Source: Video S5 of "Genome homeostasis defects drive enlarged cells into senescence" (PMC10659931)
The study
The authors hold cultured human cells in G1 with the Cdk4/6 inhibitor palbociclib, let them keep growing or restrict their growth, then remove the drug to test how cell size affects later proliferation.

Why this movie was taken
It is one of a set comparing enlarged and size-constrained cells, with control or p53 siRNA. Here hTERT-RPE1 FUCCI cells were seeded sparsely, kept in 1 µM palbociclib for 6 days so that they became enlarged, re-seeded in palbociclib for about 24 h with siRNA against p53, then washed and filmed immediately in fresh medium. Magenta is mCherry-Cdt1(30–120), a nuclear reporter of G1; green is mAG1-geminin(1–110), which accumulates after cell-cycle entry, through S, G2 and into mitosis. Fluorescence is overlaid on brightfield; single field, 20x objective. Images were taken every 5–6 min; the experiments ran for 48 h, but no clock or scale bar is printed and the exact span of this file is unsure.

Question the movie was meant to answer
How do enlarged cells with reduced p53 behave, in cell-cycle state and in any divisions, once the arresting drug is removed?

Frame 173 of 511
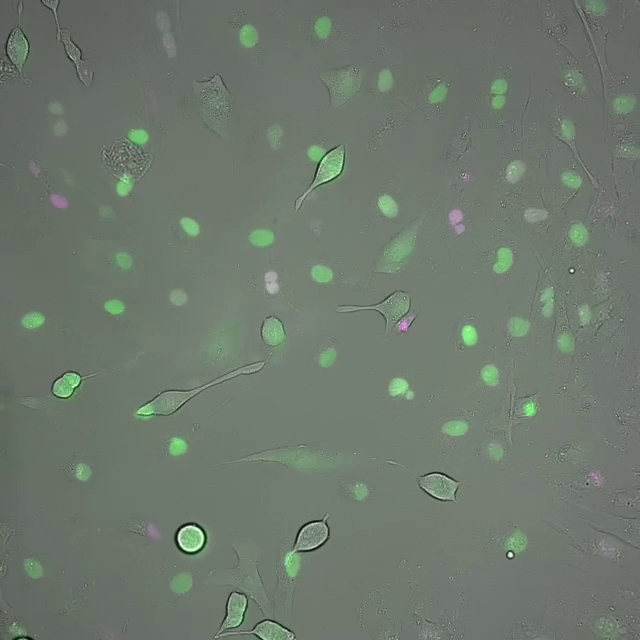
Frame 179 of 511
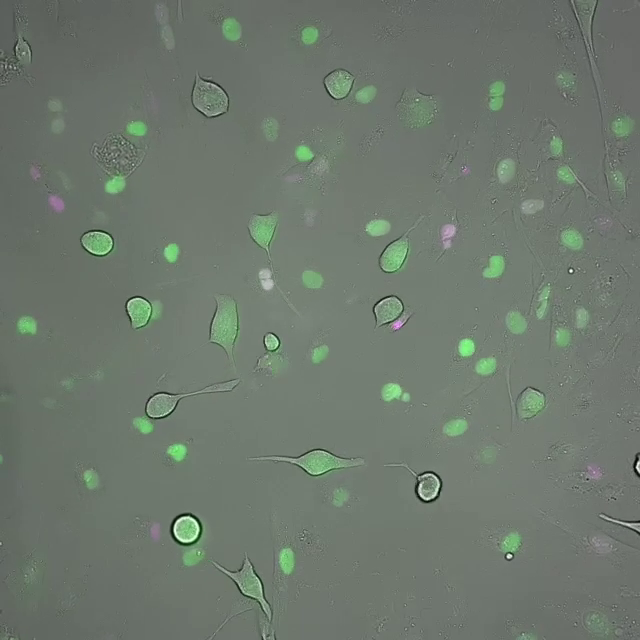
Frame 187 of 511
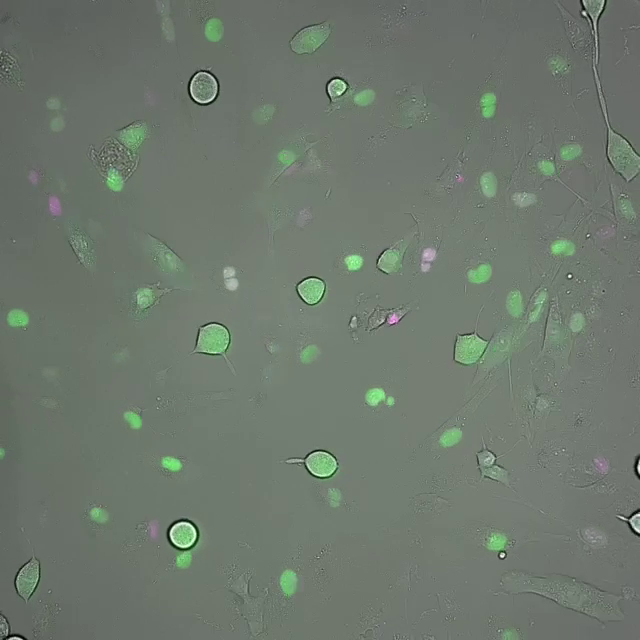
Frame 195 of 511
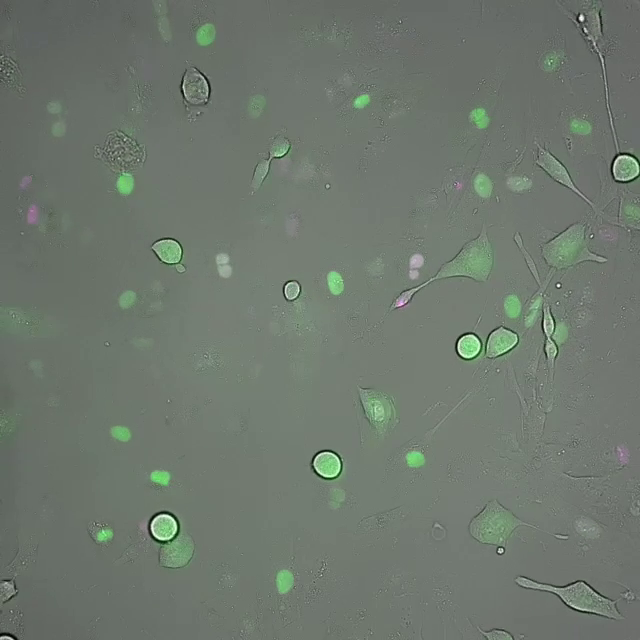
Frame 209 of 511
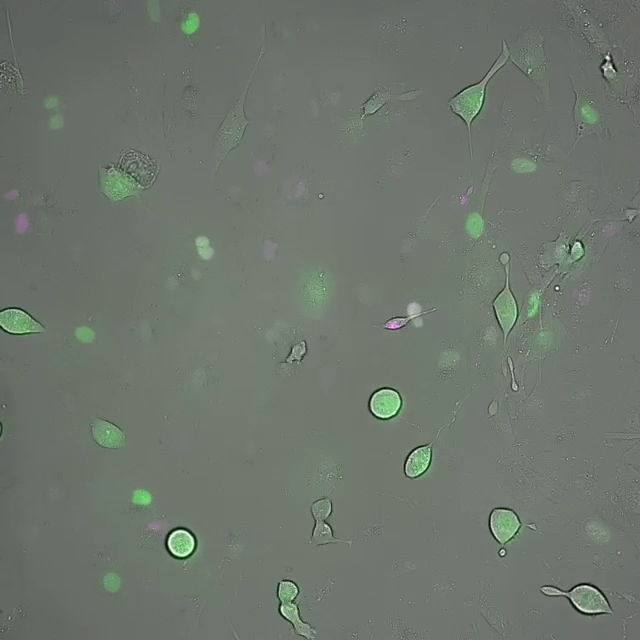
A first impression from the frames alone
Two neighbours contract, then flatten with single nuclei that still hold geminin. Both cells have cytoplasmic geminin and are strongly contracted at 195, yet by 205 two flat, pale, geminin-positive single nuclei lie in their place, and these fade over the next hours. Ordinary mitotic exit through APC/C should remove geminin quickly, as it does in the dividing cells. Retaining it in a re-formed nucleus could mean slippage with little geminin degradation, or a reversal of early mitosis by Cdk1 inactivation that returns the cell toward G2. Two neighbours doing this nearly together also raises a shared cause, such as being sisters or a local stress. The mechanism is inference.

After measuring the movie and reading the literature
Two neighbouring giant cells leave mitosis without dividing
Two neighbouring enlarged cells (2 of 2 followed) entered mitosis about four frames apart, flattened within one to two frames of each other with no visible division, and later showed the G1 colour; a lingering trace of geminin was clear in only one of them.

The tests that would settle mechanism (DNA, cyclin B1, nuclear envelope, raw channels) cannot be run here. What can be seen favours ordinary slippage into G1 over a return to G2.

Two adjacent enlarged, p53-depleted RPE1 cells are separate geminin-bright nuclei at frame 180. The left loses its nuclear outline at about frame 182 and the right at 186 as geminin spreads through each cell. The left rounds fully; the right only contracts. Both flatten at 197-199 and one pale nucleus appears in each place, with no furrow seen, in 2 of 2 cells. No global image jump accompanies this. Mitosis took roughly 80-96 and 60-78 minutes.

The reader's main reason for invoking reversal was retained geminin. Measured, most is lost in both: about half within two frames and 61-73% within five, and the left cell nearly matches one divider at that point (0.27 against 0.24). Both nuclei later turn faintly magenta, the G1 colour, though the signal is weak and dips at frame 270. A return to G2 should restore a bright green nucleus. I put slippage, including a fragmented nucleus, at 80% and reversal at 4%.

A faint geminin tail remains clear only in the left cell: about 10.6 grey levels at ten frames, against 2.5 and 2.2 in two bright dividers. The right cell gives inconsistent values and, measured on its nucleus, is near background. Across six measurable undivided cells the tail was clear in two, weak or unreliable in three and not clear in one. One of the clear cases is a size-constrained control cell, so the tail is not specific to enlarged or p53-depleted cells. A single nucleus collecting all remaining reporter, or the compressed overlay, could explain it. Rates of undivided exit could not be compared, because the detector missed visible divisions.

The near-simultaneous exit is one pair chosen by eye within a wave of mitoses. Chance was not modelled, so no shared cause is claimed.

The source paper already describes this fate class: it times mitosis to 'flattening or division', reports slippage and fragmentation, and plots more failures after p53 depletion. I did not open the S1 and S2 figure pages, only their legends. Reporter loss has been used to follow slippage in drug-arrested cells, and a similar release experiment exists. What is left over is the inconsistent geminin tail, which I did not find in the passages read or in limited searches.

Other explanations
(1) Reversal of early mitosis to G2: about 4%. For: a faint green nucleus re-forms in A. Against: 61-73% of the signal is gone by +5 and both nuclei later turn magenta (2 of 2), whereas a return to G2 predicts a bright green nucleus. No direct Cdk1 test.
(2) Pale nuclei belong to other cells, or a division was missed: about 8%. For: crowded, faint. Against: followed frame by frame, 192-207, cytoplasm spreading around each nucleus.
(The remaining 8% is unresolved.)
(3) Tail is a display, thickness or background effect: about 45%, for the tail only. For: 8-bit compressed overlay, hand-placed windows, B inconsistent between two measures, two undivided cells elsewhere weak (C 5.4, S4 4.8) and one without a clear tail (2.5). Against: 2 of 2 bright dividers reach 2.2-2.5 in the measure that gives 10.6 in A.
(4) Shared cause or signalling between the two: about 5%. For: touching, exits within 1-2 frames despite entries four apart. Against: 1 pair picked by eye within a wave of mitoses; chance not modelled. Whether they are sisters is untestable here.

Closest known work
Nearest: PMC10659931 (source; opened in passages): same movie, same fate class. Left over: only the post-exit geminin tail, clear in 1 of 2 focal cells, and one near-simultaneous pair.
PMC7098889 (opened, passages): the FUCCI APC/C reporter falls gradually in drug-arrested mitosis, blocked by MG132; its destruction marks mitotic end in their timing. Differs: drug arrest; no residual tail in passages read.
PMC8922273 (opened, passages): RPE1-FUCCI fates and abnormal nuclei after release from prolonged CDK4/6 inhibition; no post-slippage geminin decay in passages read.
PMC12871375 (not opened, abstract opening only): insufficient p21 permits mitotic entry then slippage; other cells and drugs.
PMC3305350 (not opened, abstract opening only): APC/C-Cdh1-driven slippage in yeast.
PMC3083515 (not opened, abstract opening only): geminin escapes degradation in G1 of mouse pluripotent cells.

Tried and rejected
Splice or focus jump at 197-199: not seen. Automatic dark-ring detection to compare undivided-exit rates: 10 events in main, 1 in S4, 2 in S2, 0 in S3; it missed visible divisions, so no rates. Events main 154, main 156 and S2 168: windows contaminated by neighbours, discarded. Divider E: too dim, noisy. Fixed boxes in a check include neighbours; rechecked with local background in a check. Measurements against a general tail: B's hand-placed values (0.5, 3.3, 0.0), B's late rise, main 184 at 2.5, C at 5.4 and S4 at 4.8 at +10, and A nearly equal to divider F at +5. The first version's claim that the tail held for both focal cells is withdrawn.

